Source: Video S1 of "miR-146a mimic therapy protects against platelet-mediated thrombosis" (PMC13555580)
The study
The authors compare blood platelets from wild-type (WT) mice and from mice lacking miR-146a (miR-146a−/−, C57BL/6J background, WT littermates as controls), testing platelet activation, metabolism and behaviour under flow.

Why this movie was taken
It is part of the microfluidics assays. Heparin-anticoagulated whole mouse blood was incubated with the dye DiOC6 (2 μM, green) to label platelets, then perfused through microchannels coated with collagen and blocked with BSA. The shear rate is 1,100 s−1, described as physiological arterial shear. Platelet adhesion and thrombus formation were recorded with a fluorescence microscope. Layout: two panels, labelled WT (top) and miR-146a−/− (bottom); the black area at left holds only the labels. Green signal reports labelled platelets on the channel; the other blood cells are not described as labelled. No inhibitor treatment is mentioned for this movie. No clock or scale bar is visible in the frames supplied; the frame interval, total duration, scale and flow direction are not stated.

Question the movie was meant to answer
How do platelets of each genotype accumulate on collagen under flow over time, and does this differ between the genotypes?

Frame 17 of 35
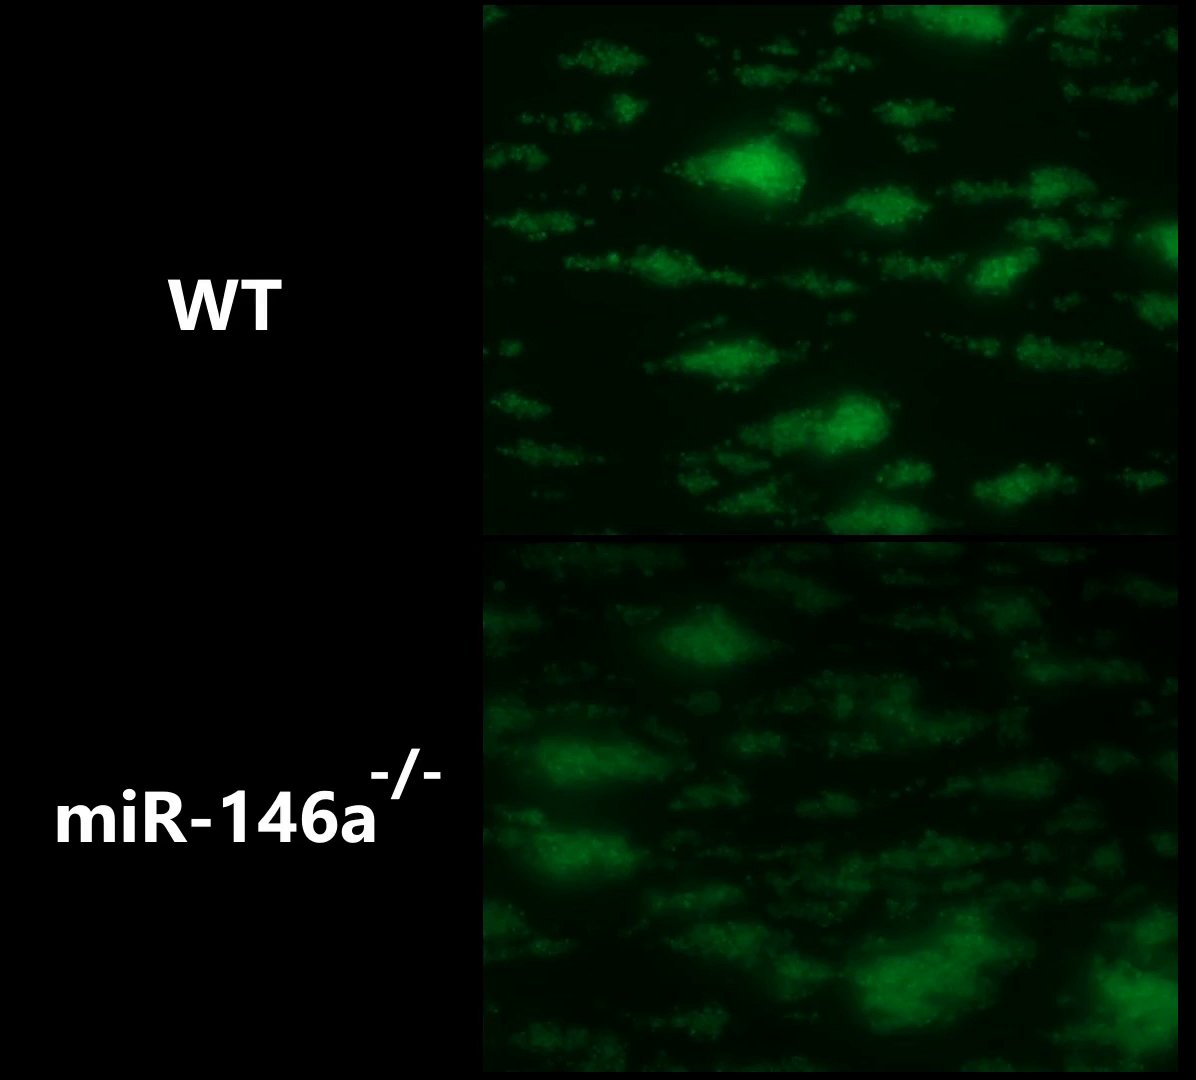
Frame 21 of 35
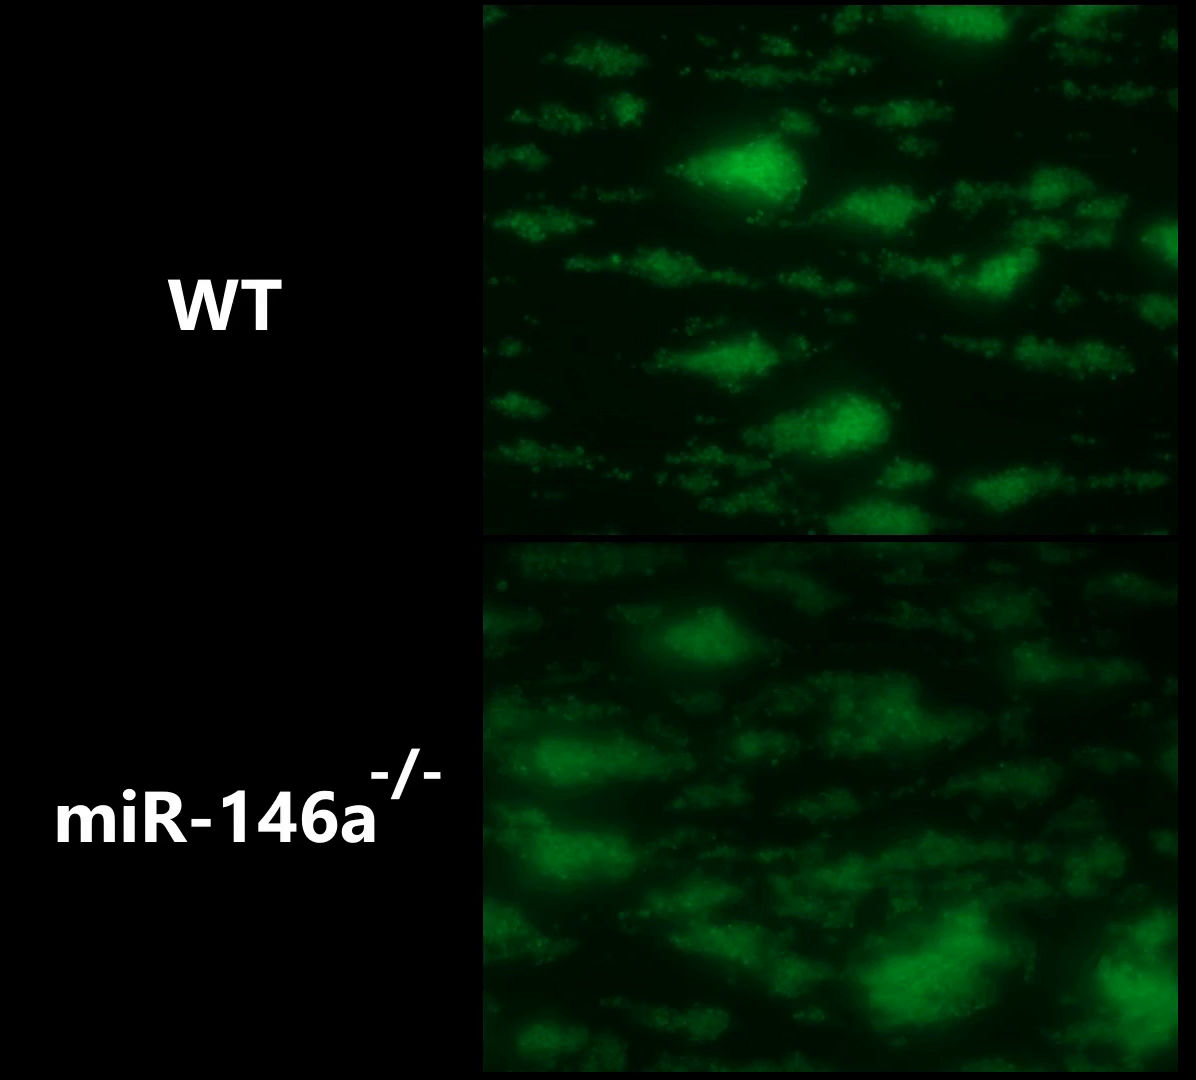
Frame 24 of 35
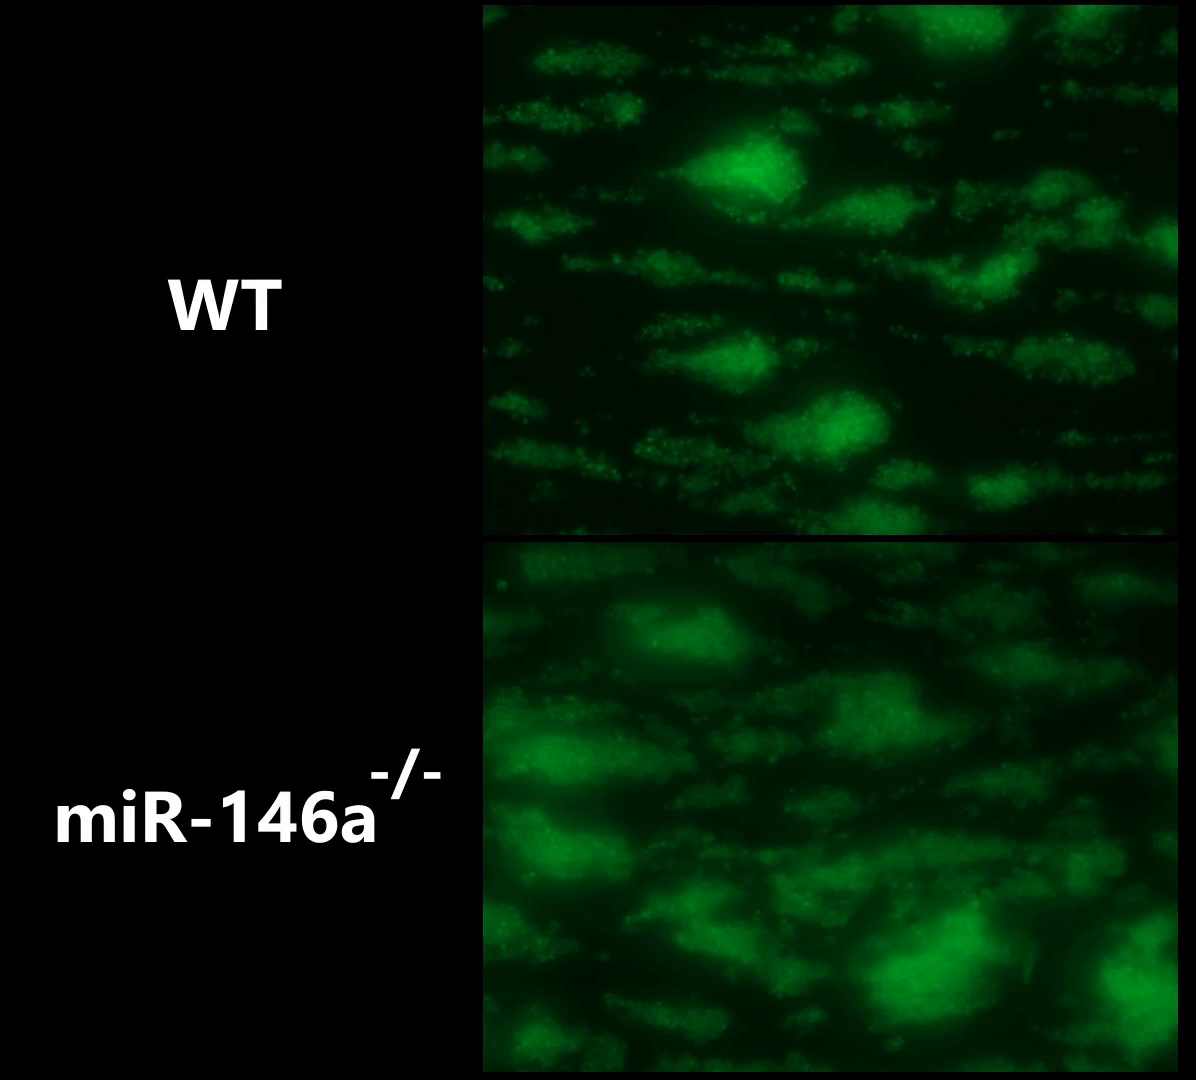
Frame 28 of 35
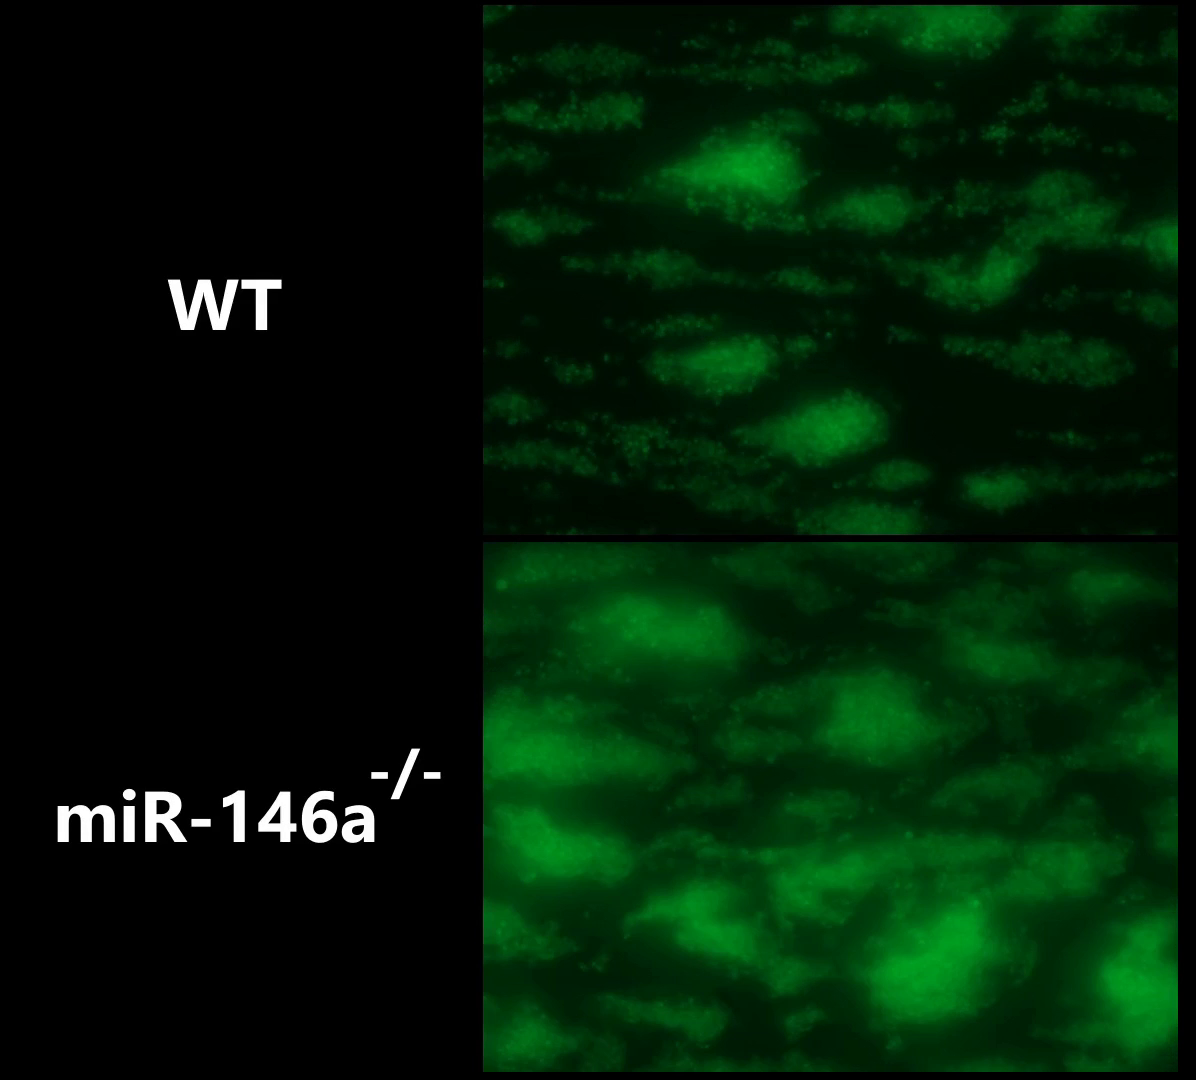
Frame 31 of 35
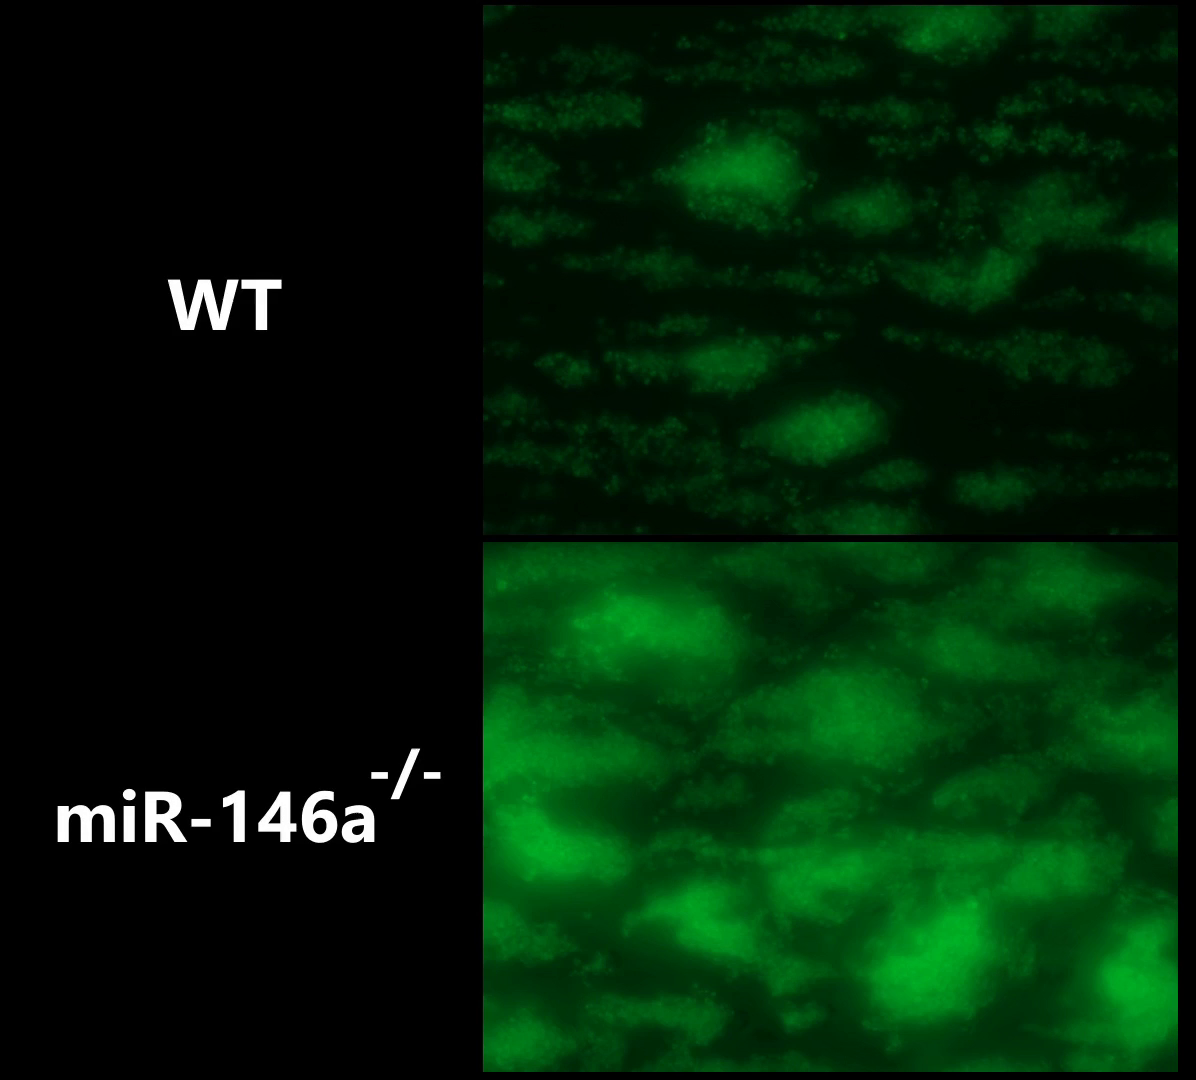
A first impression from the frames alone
Late platelet signal moves in opposite directions: WT cores fade while mutant thrombi keep brightening. Seen in frames: WT thrombi hold nearly the same footprint while their thick cores dim, and mutant masses brighten strongly. Established: DiOC6 is a cationic dye whose accumulation depends on membrane potential, including mitochondrial potential, and strongly activated procoagulant platelets lose mitochondrial potential. Inference: part of the divergence could be a metabolic or activation-state difference rather than platelet number. WT cores may be depolarising or contracting while mutant platelets keep their charge. Bleaching, focus shift, loss of upper WT platelets or unequal exposure could explain it equally well. The background says metabolism was studied but does not link it to this dye signal.

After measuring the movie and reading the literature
Normal clots dim everywhere late; cause untested
In one movie, all 43 normal platelet clumps measured grew dimmer near the end, thin ones as much as thick ones, while none of 28 mutant clumps did, which most likely reflects dye fading or changed imaging conditions rather than a change in the clot cores, although the cause could not be tested.

What could not be tested comes first. There is one field per genotype, no exposure record and no voltage-independent platelet label, so the cause of the dimming is inferred. The file is ten images held for several frames each, and the WT fall spans two intervals.

The opposite trends are real. Between frames 24 and 31 the centres of 43 of 43 WT aggregates dimmed and of 0 of 28 mutant aggregates.

The emphasis on thick cores does not hold. WT regions at every brightness above grey level 35 kept 0.71-0.75 of their signal, and the dimmer half of the aggregates lost as much as the brighter half. The same measurement clearly detects a simulated core-only loss. One result points the other way: centres lost slightly more than edges in 37 of 43 WT aggregates. The same sign in 27 of 28 brightening mutant aggregates suggests deposition at edges (inference), but a small core effect remains possible. WT kept recruiting platelets, with resolved spots rising from 793 to 1052, and the image neither drifted much nor blurred.

Two technical causes fit best. Attached platelets may lose dye signal, hidden until vertical growth slows: small stable WT clusters tended to fade from frame 17 to 24, while cores still brightened, and persistent spots faded in both genotypes up to frame 28. But the early fade shrinks when clusters are selected from the later frame, and WT loss speeds up at the end, when mutant spots stop fading. Constant bleaching does not predict that. A lamp, exposure or display change in the WT recording would explain the late acceleration, yet newly attached WT spots dim clearly only at a low detection threshold. I cannot separate the two.

In the mutant, the proportional rise is largest in dim areas between thrombi, as spreading deposits and out-of-focus light would give. Brightness is not comparable between panels: new WT spots are about twice as bright from the first interval.

The paper reports mutant overgrowth as volume. Figure 6H has ten points, matching the ten images, and WT volume flattens without falling. Figure 2D shows more phosphatidylserine on thrombin-stimulated mutant platelets, which argues, from a different assay, against mutant platelets preferentially keeping their charge. The nearest outside result is 14-3-3ζ deficiency preserving platelet mitochondrial potential, by TMRM. DiOC6 at this dose has served as a membrane stain.

A field-wide WT potential loss is not excluded, but nothing measured favours it. The practical point is narrow: late DiOC6 intensity in this movie should not be read as platelet amount or metabolic state.

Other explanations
1. Field-wide loss of membrane potential in WT platelets (about 0.08). FOR: DiOC6 can respond to potential (established); the late acceleration and the WT-only direction are compatible. AGAINST: nothing specific to potential is measured; thrombin-stimulated mutant platelets expose MORE phosphatidylserine (significant at 3 min, n=4-9, Fig 2D) and more ROS (Fig 2E), opposite to mutant platelets staying charged, though that is another agonist in suspension. A core-only version is contradicted by the thickness test and its control.
2. Contraction or loss of upper platelets in WT (about 0.08). FOR: centre fell slightly more than edge in 37/43 WT aggregates. AGAINST: same centre-edge sign in 27/28 mutant aggregates; thin aggregates dim as much as thick ones; area grows slightly; published WT volume flattens rather than falls.
3. Focus change (about 0.05). AGAINST: sharpness per signal rises and drift is small. A z-shift with new in-focus platelets is not fully excluded.
4. Other or mixed (about 0.04).

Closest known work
PMC13555580 (source, opened): same experiment, mutant thrombi larger by volume; no dye-intensity analysis found.
PMC5052641 (opened) is the nearest outside paper: 14-3-3ζ-deficient mouse platelets maintain mitochondrial potential (TMRM, flow cytometry) after CRP/thrombin, with less phosphatidylserine exposure. Same: genotype-dependent platelet potential. Differs: potential dye in suspension, less procoagulant mutant.
PMC7472438 (opened): DiOC6 1-2 µM as membrane stain, annexin V as separate procoagulant marker.
PMC11552338 (opened): DiOC6 1 µM thrombi on collagen under flow with annexin V.
PMC9192180 (not opened, abstract only): contraction of flow-formed aggregates.
Left as new: only the unreported WT-wide late dimming in this one movie, most likely technical. Searches covered openly licensed PMC titles and abstracts only.

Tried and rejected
Core-only dimming: rejected using brightness bins, aggregate halves and a simulated positive control, with the caveat of a small centre-edge difference. Defocus/drift: not supported. Held frames: found. My earlier claim of a steady pre-existing fade of about 13% per interval: weakened, because reverse-time selection reduces it. Fresh-platelet gain test: threshold-dependent, undecided. Mutant stable clusters in the last interval: 0-3 per test, unusable. Absolute comparison between panels: not used; new WT spots are about twice as bright as mutant ones from the first interval (12.4 vs 6.5), so exposure, staining or focus is probably unequal.

